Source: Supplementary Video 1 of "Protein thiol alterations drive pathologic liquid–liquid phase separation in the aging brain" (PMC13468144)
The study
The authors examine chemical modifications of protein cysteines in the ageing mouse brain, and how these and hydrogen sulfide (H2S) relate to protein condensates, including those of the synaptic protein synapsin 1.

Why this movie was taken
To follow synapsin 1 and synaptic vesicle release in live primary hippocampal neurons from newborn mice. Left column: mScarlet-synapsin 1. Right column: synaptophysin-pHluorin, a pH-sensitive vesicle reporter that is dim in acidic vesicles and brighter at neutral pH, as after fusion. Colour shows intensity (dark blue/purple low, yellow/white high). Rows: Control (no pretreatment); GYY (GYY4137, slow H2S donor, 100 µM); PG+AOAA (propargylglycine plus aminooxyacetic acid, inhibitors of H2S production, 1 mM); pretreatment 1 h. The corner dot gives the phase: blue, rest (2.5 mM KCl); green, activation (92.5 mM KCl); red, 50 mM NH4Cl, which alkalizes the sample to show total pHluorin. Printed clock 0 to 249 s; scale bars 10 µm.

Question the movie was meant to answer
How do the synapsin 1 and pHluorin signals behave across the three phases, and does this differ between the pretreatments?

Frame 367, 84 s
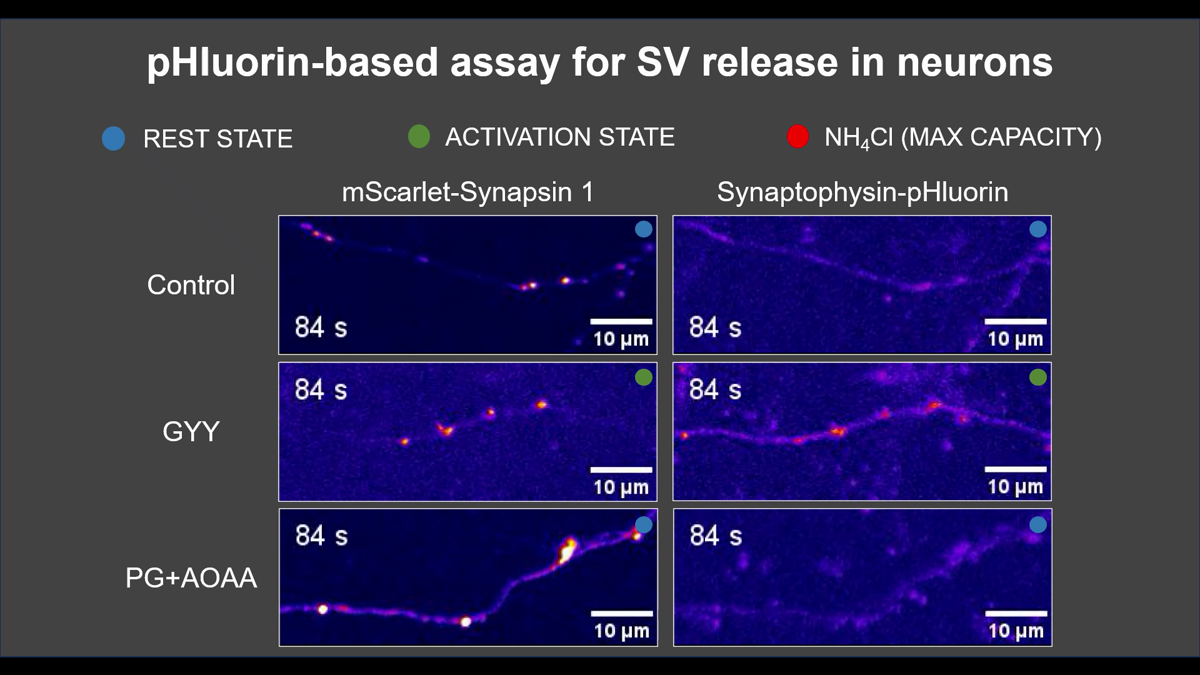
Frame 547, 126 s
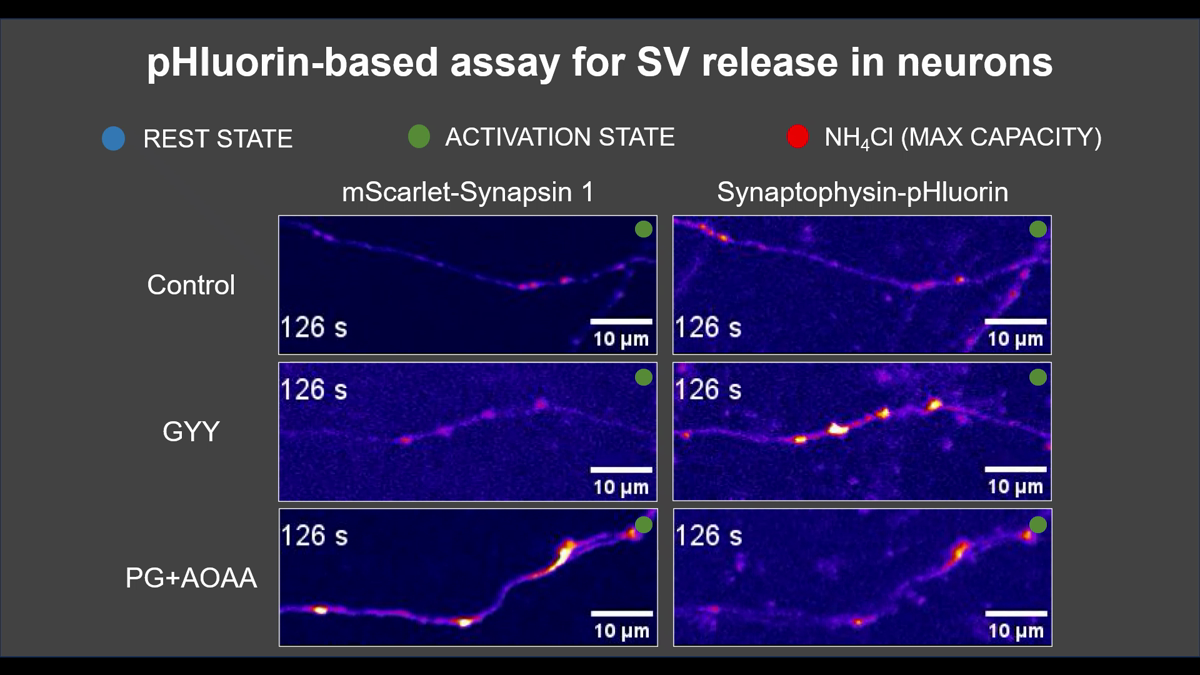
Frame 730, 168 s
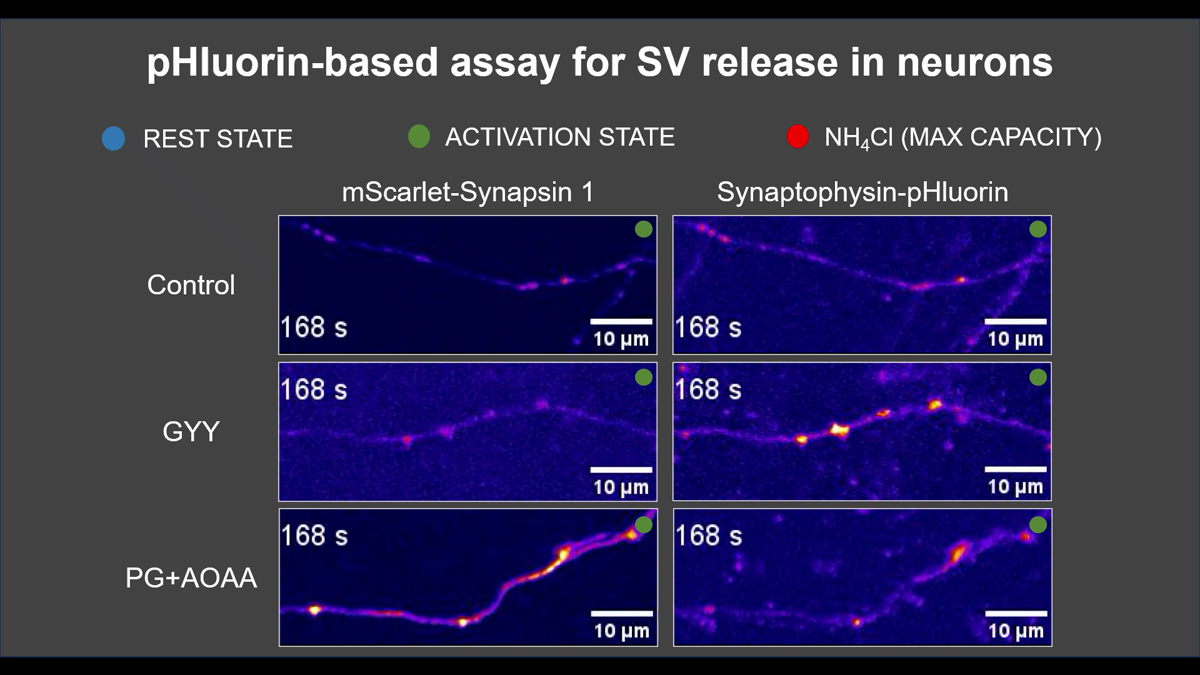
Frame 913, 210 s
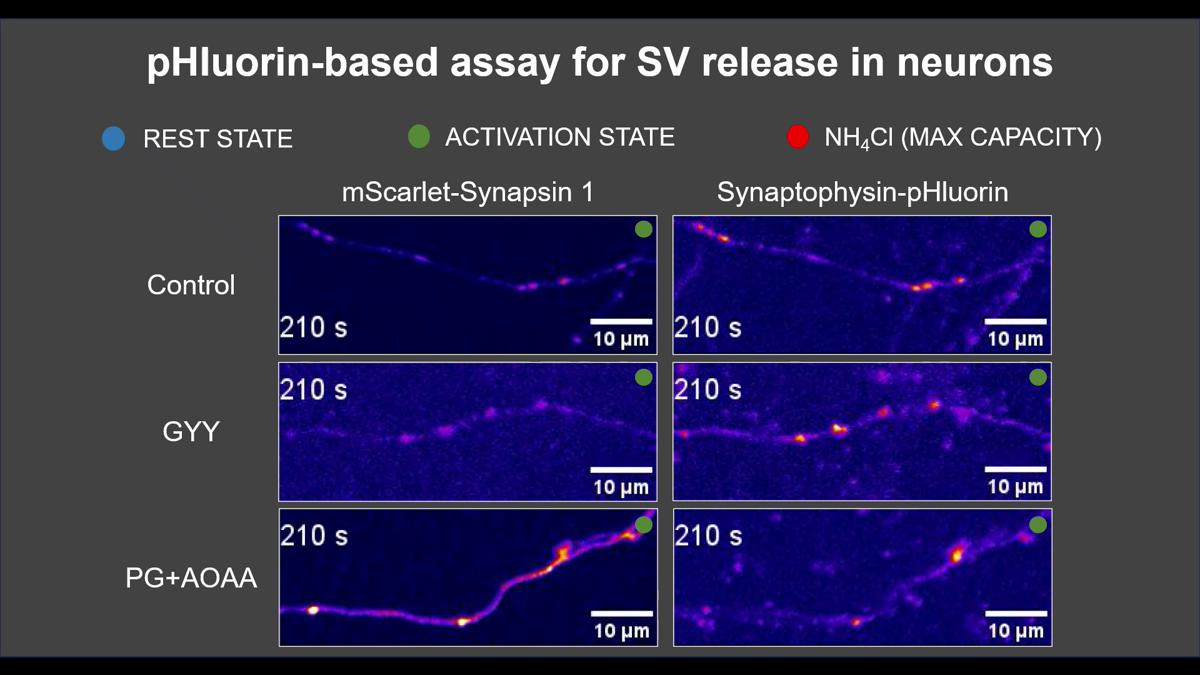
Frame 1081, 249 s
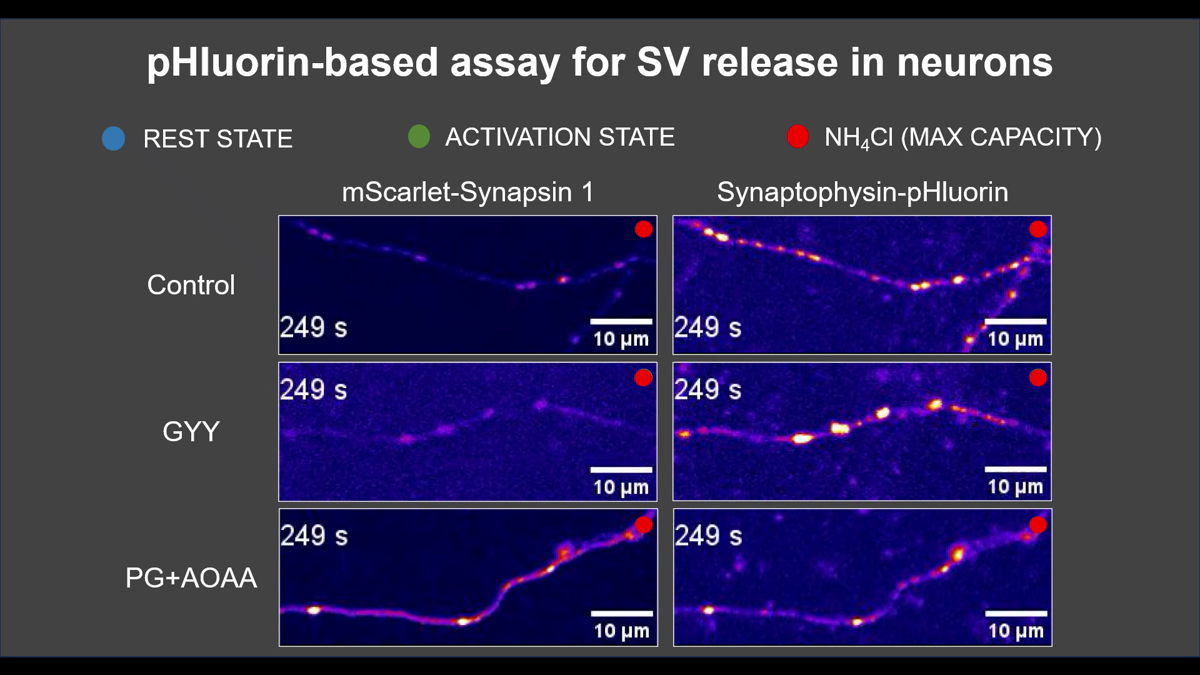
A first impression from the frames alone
Two boutons recondense synapsin during continued high KCl while the accumulation on the same axon keeps losing it. Seen: both isolated puncta smear along the shaft and dim, lowest near 135 and 142 s, then are compact and bright again by about 157 s with the phase dot still at activation. The accumulation thins and stays reduced to the end. GYY puncta stay weak. Established: calcium-driven phosphorylation disperses synapsin, and reclustering is normally described after stimulation ends. Inference: dispersal may be gated bouton by bouton, by local calcium decay, phosphatase activity or the cluster's own cohesion, and low H2S could favour re-entry. One axon, a late start and display saturation keep the drug link weak.

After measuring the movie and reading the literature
Some synapsin clusters re-form during continued high potassium
In one axon treated with blockers of H2S production, 2 of 3 measured synapsin clusters spread out and then re-formed, one about fully and one partly, while high potassium was still on, and the third, larger cluster kept shrinking; 3 of 5 clusters in the control axon and 1 of 4 in the H2S-donor axon also re-formed, so the drug is not shown to be the cause.

Synapsin 1 leaves boutons when activity drives calcium in, and returns later. The claim was that two boutons on a PG+AOAA axon regain synapsin while high potassium continues and a large accumulation on the same axon keeps losing it.

What cannot be tested comes first. There is one axon per condition, no calcium or phosphorylation readout and no inert red marker, and the PG+AOAA panel is clipped. The comparison that bears on the drug went against it.

The sequence itself is in the pixels. With pHluorin onset at 117.8 s, bouton A's excess over its flanks fell to 0.58 of baseline and returned to 1.01; B fell to 0.23 and returned to 0.67, while the shaft beside B filled and then partly emptied. Without flank subtraction the rises are smaller: A 0.81 to 0.96 (SE of rise 0.07), B 0.60 to 0.81 (SE 0.08); the peak-pixel rise is weak in both. The dot stays green. The accumulation kept its clipped signal until about +30 s, then lost roughly 40%. Steady shaft width argues against defocus, although debris contrast was slightly lower during the dip.

Across the movie 6 of 12 puncta re-formed: 2 of 3 with PG+AOAA, 3 of 5 control, 1 of 4 GYY. A fourth control punctum that I first counted dropped out on raw signal. Clipping the control and GYY puncta artificially raised their apparent recovery to B's level or above (c296 0.65, c353 0.70, g95 0.75 against B 0.66). Only A stays higher, too little for a drug effect.

What is left is that, in these axons, return does not need the stimulus to end and differs between puncta. The cause is untested. Falling drive or dephosphorylation would fit, but pHluorin retention did not predict recovery (rho -0.15, p 0.65). Uneven perfusion could mimic it. The accumulation may simply drain slowly where neurites run together.

The paper does not report this. Fig. 3i averages control and Na2S to a plateau, without PG+AOAA, and offers little sign of recovery on average. The passages found in the text, supplement, reviews and Reporting Summary do not discuss it. The nearest paper I opened, PMC4705275, shows dispersal then slow reclustering with a 900-pulse train; PMC10593750 used 90 mM KCl without a reclustering time course in the passages read. Chi et al. 2001 could not be opened and may already cover it. I judge it a modest new case of a known behaviour.

Deciding test: unclipped synapsin with calcium imaging and an inert marker in many axons per condition, with and without calcineurin inhibition.

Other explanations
1. Low H2S specifically favours re-entry (about 7%). For: A reaches about 1.0. Against: 3 of 5 control puncta re-form; and when I clipped control and GYY puncta at 45% of their resting peak, to imitate the PG+AOAA display, late excess rose to c296 0.65, c353 0.70, c145 0.80, g95 0.75, equal to or above B (0.66). Only A remains higher. This axon is also brighter, possibly from expression.
2. Focus or movement (about 8%). For: A shifts ~8 px, debris drifts 2-4 px, debris contrast is ~12% lower in the dip, no inert red marker. Against: shaft width between A and B steady, flanks gain while puncta lose, A and B minima differ by 6 s.
3. Display saturation (about 5% as sole cause). It inflates recovery: clipped c296 0.47 becomes 0.65. Against as cause: clipping did not turn the non-recovering c255, g137 or g184 into recoverers, and unclipped control puncta recover.
4. Interrupted or uneven perfusion (about 10%). Not excludable: control pHluorin shows secondary rises, and Methods state 5 min high KCl while this movie's activation phase lasts about 2-2.6 min.
5. For the accumulation only: slow drainage of a large, clipped cluster where two neurites run together (visible), rather than a separate regime; about 50%, compatible with the best reading.

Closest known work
Nearest opened: PMC4705275. Synapsin I-GFP in hippocampal boutons disperses into the shaft during 900 pulses at 10 Hz, then slowly reclusters. Same: loss, shaft gain, return. Differs: field stimulation, no H2S; return not shown under maintained high KCl. Left as possibly new: return while high KCl continues, in some puncta but not others.
PMC4504226 (opened): GFP-synapsin Ia returns to baseline 3 min after 900 APs; a SUMO-deficient mutant returns more slowly. Same: reclustering, dependent on synapsin modification. Differs: after the stimulus.
PMC10593750 (opened): 90 mM KCl with synaptophysin-pHluorin and mCherry-synapsin; z-stacks before and right after KCl only. Same assay type; no time course of reclustering found in the passages read.
PMC7995663 (opened): 2 min KCl in synaptosomes, S9/S603 phosphorylation up, S62/S67/S549/S551 down. No imaging.
PMC9678998 (opened): calcium-binding mutant synapsin; vesicle reclustering fails after high-frequency stimulation.
PMC8002314 (opened review): transient synapsin dispersal in activity.
PMC13496291 (opened): mScarlet-synapsin condensates; no KCl reclustering found.
Chi, Greengard and Ryan 2001, 'Synapsin dispersion and reclustering during synaptic activity': cited; not found by title search, not opened. Its title is close enough that it could already contain this.

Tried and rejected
First axon path missed the bend; refined on the ridge. Minimum-picking inflates recovery; replaced by fixed windows. Flank subtraction can create apparent recovery as flanks fall; raw core added, which removed c3 and cut my control count from 4 of 5 to 3 of 5. c1 and c2 dropped: neighbours lie in their flanks; they are outside the 12. Clipping imitation on control and GYY: recovery inflated, non-recoverers unchanged. pHluorin-reclustering link: not found. Not runnable: calcium, phosphatase, inert marker, replicates, unclipped PG+AOAA data.

